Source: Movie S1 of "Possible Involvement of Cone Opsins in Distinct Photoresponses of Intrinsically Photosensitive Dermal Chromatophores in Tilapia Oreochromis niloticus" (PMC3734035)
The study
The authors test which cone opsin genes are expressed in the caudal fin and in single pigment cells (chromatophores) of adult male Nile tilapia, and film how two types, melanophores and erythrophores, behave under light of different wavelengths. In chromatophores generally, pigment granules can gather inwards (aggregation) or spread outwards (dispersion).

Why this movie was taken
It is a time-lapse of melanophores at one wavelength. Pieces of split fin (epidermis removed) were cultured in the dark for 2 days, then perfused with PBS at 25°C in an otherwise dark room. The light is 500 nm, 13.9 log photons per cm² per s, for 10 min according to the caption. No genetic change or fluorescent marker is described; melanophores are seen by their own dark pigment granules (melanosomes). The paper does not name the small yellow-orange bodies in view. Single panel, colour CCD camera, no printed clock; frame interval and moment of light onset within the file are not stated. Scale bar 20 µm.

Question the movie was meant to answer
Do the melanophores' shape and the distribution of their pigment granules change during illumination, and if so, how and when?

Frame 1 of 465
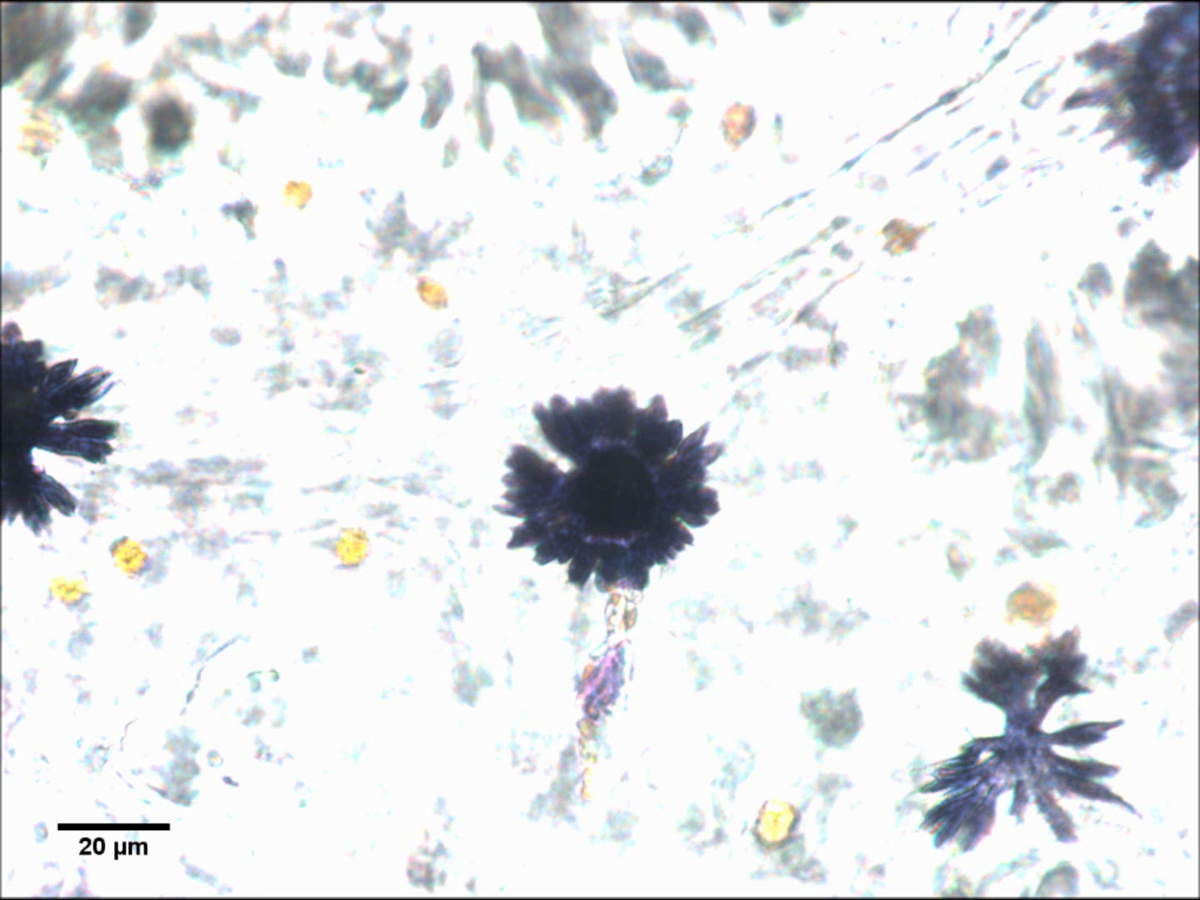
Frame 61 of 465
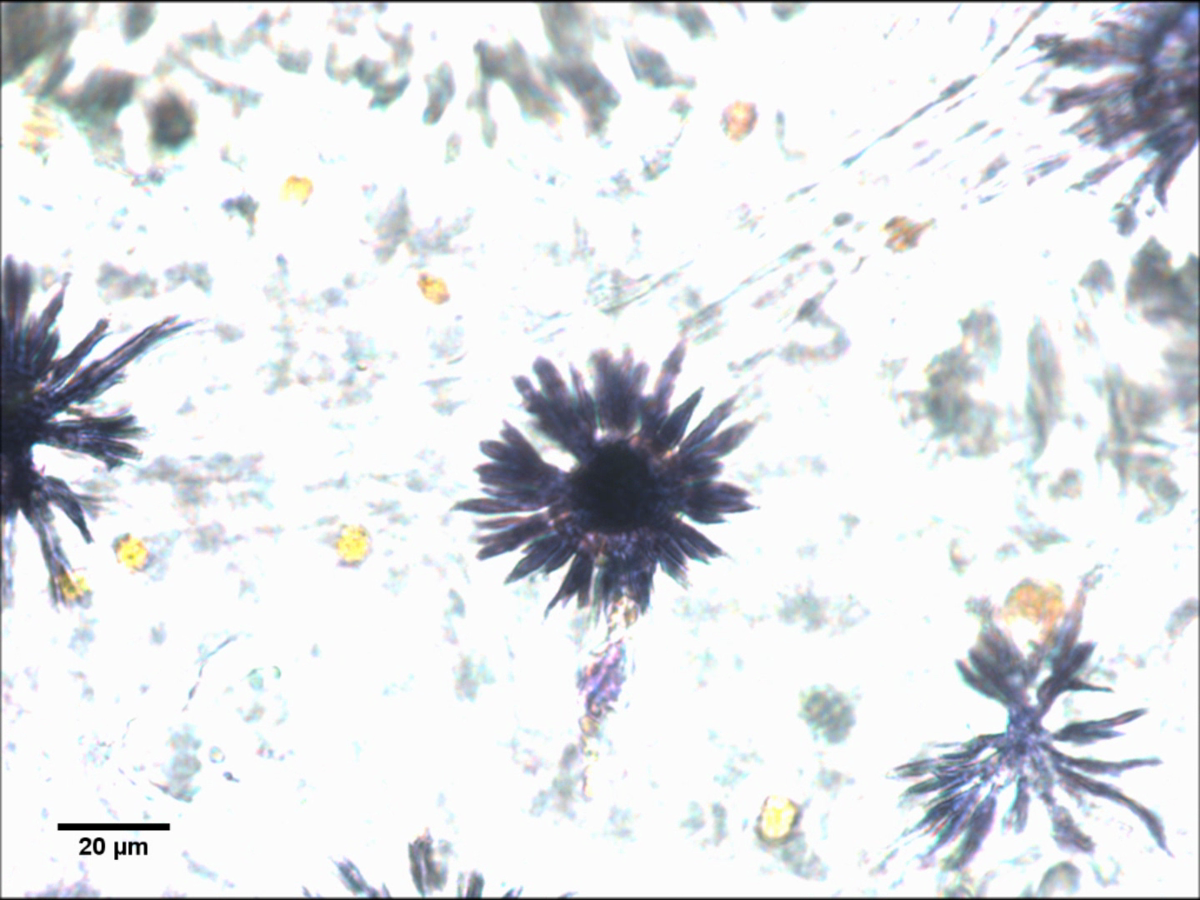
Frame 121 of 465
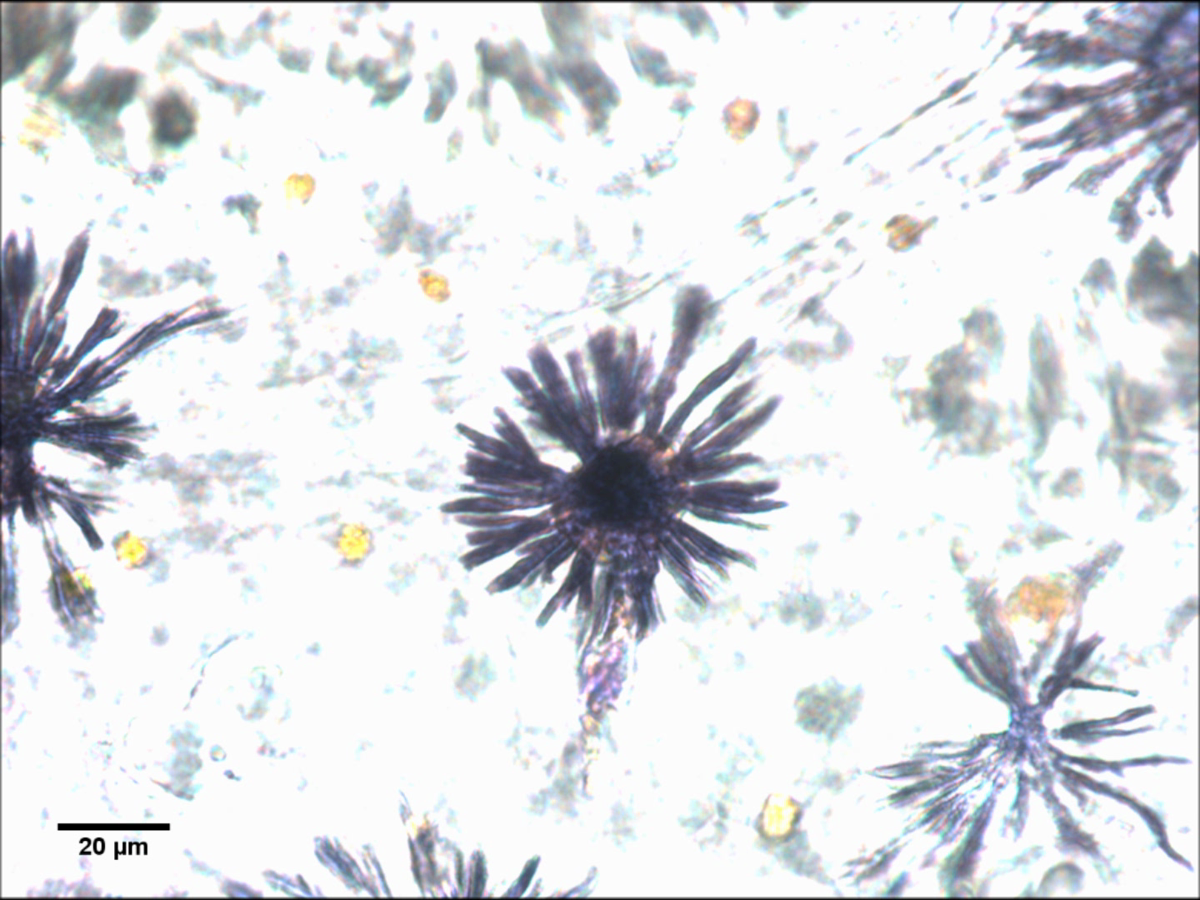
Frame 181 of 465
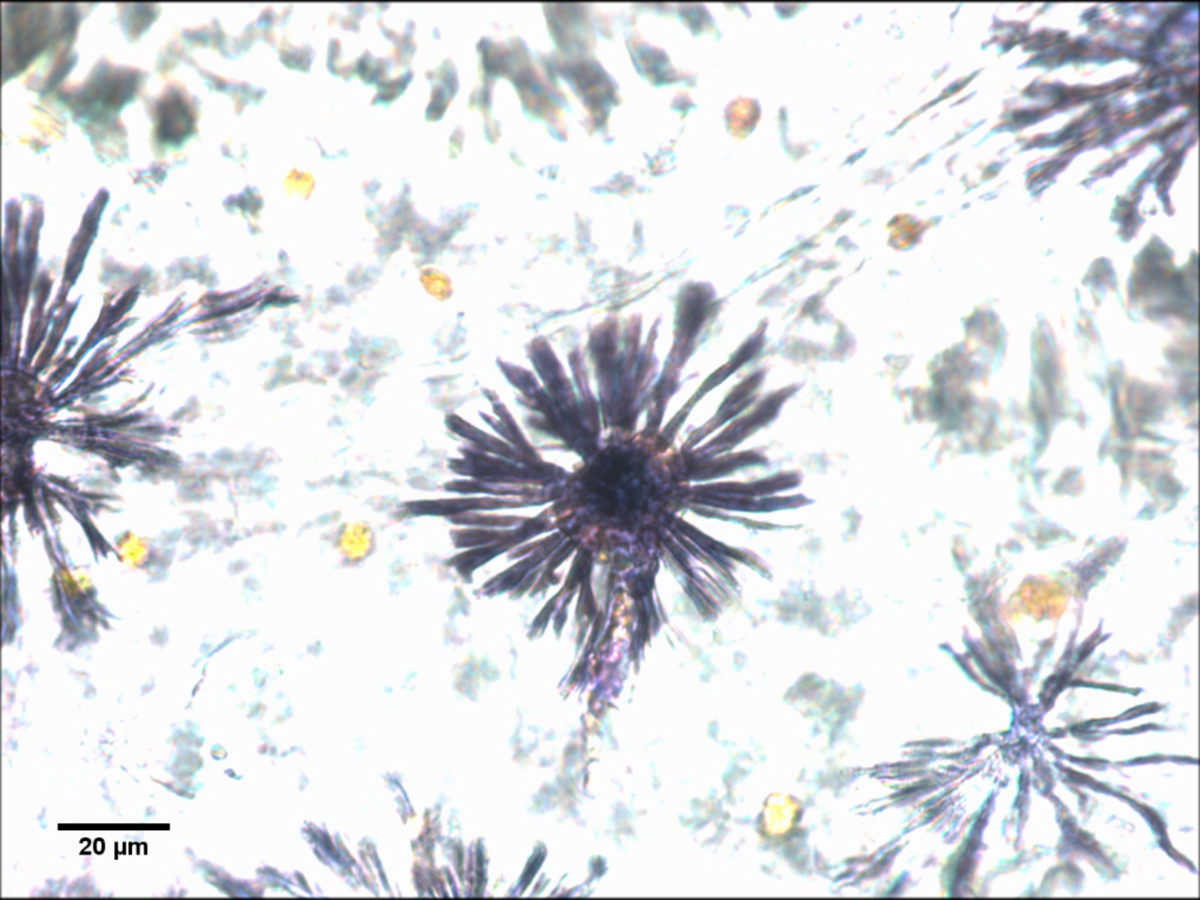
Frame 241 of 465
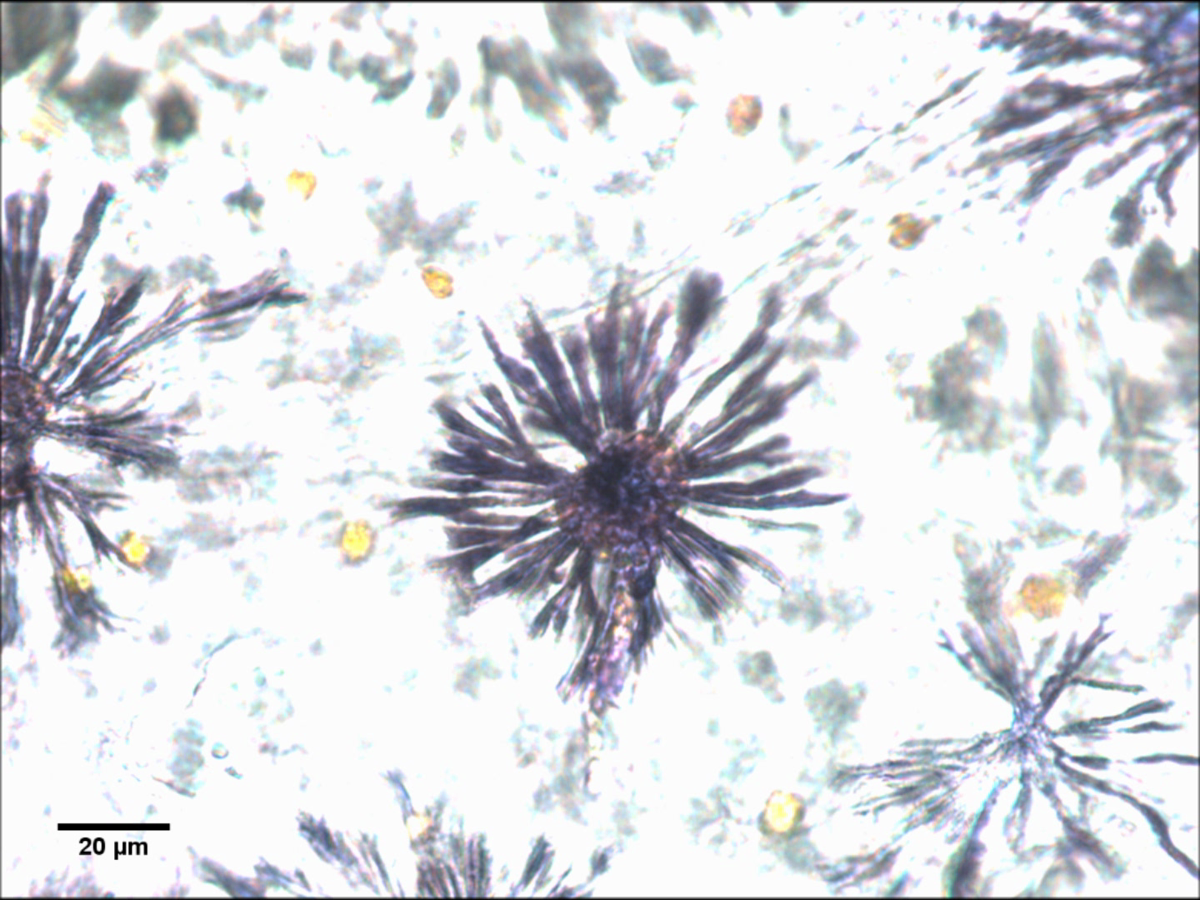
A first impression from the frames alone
All melanophores disperse pigment in the same direction, with no visible lag. Seen: melanosomes move outward in every melanophore. The central cell widens from about 40 to 82 µm by frame 241, mostly early, and later images add no visible retreat. The first fresh image already shows movement. Known: in fish melanophores generally, high cAMP favours net outward kinesin transport. Inference: the cells share a cue, possibly direct phototransduction in the skin, because circulating hormones are gone. The missing lag means light began before the file, the response is faster than the image interval, or dispersion was already under way. Perfusion, release from dark culture and imaging light remain alternatives.

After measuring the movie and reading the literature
Tilapia black pigment cells spread pigment under light
Over a light exposure captioned as 10 minutes, all five black pigment cells in one view of tilapia fin spread their granules outward, three of them clearly from the first fresh image, which is the result the paper already reports.

The test that would settle the cause, dark perfusion followed by timed light, is absent from this movie, and no second movie exists. What follows is one field with five cells.

Fish melanophores darken skin by sending black melanosomes out along their arms. The first reader saw every melanophore do this with no visible lag and inferred a shared cue, perhaps light sensed in the skin.

The movement is real. The file holds 31 images, each shown for 15 frames. After drift correction, 5 of 5 cells spread. The central cell widens from 37.7 µm to 77.1 µm at image 16 and 84.7 µm at image 21. At the first image change the rim darkens in 24 of 24 sectors of the central cell, 10 of 12 of the left and 10 of 12 of the upper-right cell, but only 9 of 21 of the lower-right cell, and four static tissue patches do not change. The lower-edge cell is scarcely in view then. So "no visible lag" holds clearly for 3 of 5.

Some measurements go against a full-rate start. The second step is larger than the first in all five cells, and the left cell's first front step is slower than its later ones at two of three thresholds. Step sizes are irregular, so this does not establish a delay. Spreading is also not over by frame 241: the central radius goes from 33.2 to 43.2 µm afterwards. The late loss of dark area accompanies darkening rims and clearing centres, so I read it as thinning.

The lack of lag says little about mechanism. Light onset is unmarked, and the image interval, perhaps 20 s, is inferred. A fast response, earlier light or earlier dispersion all fit.

For the cause, Figure 4 helps more than the movie: cells are compact or only partly dispersed after dark culture and 15 minutes in PBS, then dispersed after 3 minutes in all six examples. Erythrophores in Figure 5 reverse direction with wavelength, which argues against simple washout. Light sensed in the skin is the best account, about 80%. The full-colour images imply broadband light as well, and the sensor could lie in neighbouring cells, as SWS1 does in hogfish.

The finding is the source paper's own stated result. Trout smolt melanophores and isolated zebrafish tails respond similarly. Only the per-image numbers are added here.

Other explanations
Main alternatives to light as the cause, about 20% together: 
(1) Perfusion, release from dark culture or washout of an aggregating transmitter, about 18%. For: no dark control. Against: Fig. 4 cells remain compact or only partly dispersed after 15 min in PBS; wavelength-dependent erythrophores. 
(2) Drift, focus or display artefact, under 2%. Against: four static controls at 0 after registration.
Subdivisions within the light explanation, which overlap and do not add to it: 
(3) White imaging light contributes or is the main driver, about 25%. For: background near 252 in all three channels, unlikely from a 10-nm-wide beam alone; melanophores respond at every wavelength. Against: erythrophore direction follows the test wavelength, so the beam acts at least there. 
(4) Dispersion already under way at image 1, about 35%. For: clear first-step movement in 3 of 5 cells and a partly dispersed lower-right cell. Against: compact central cell; second step larger than first in 5 of 5. 
(5) Nerve endings or neighbouring cells relay the signal, about 15%; not excluded.

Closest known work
Nearest: PMC3734035, the source (opened, full text; Figs 4-5 viewed): same movie and same result. Left as new: only per-image numbers and the count of cells moving at the first image change, in one field. 
PMC4232760 (opened, passages): rainbow trout smolt melanophores disperse at 420-600 nm and aggregate at 380-400 nm; differs in species and UV response. 
PMC3906139 (opened, passages): zebrafish isolated tails and eyeless mutants disperse melanosomes to visible light; differs in species and stage. 
PMC3925314 (opened, passages): tilapia erythrophores; different cell type. 
PMC10444757 (opened, passages): hogfish SWS1 lies beneath chromatophores, so the sensor need not be the melanophore. 
PMC13465509 (opened, passages): tilapia adcy5 mutants disperse poorly, improved by cAMP; not a light test. 
PMC4052817 (search summary only): Xenopus melanophores disperse to light.

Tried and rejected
Dark-pixel area: falls late, and from early on in the lower-right cell, as pigment thins below threshold. Contiguous-front tracking: fails late and throughout in the lower-right cell, where arms break into clumps; its image-31 width of 46.7 µm is the same failure, so only early central and left values are used. Raw absolute difference: brightness changes raise it in controls too. First version of the fourth control: included the scale bar, corrected in a check. My earlier statement that the first step is already at full rate was withdrawn after a check. A check did nothing.

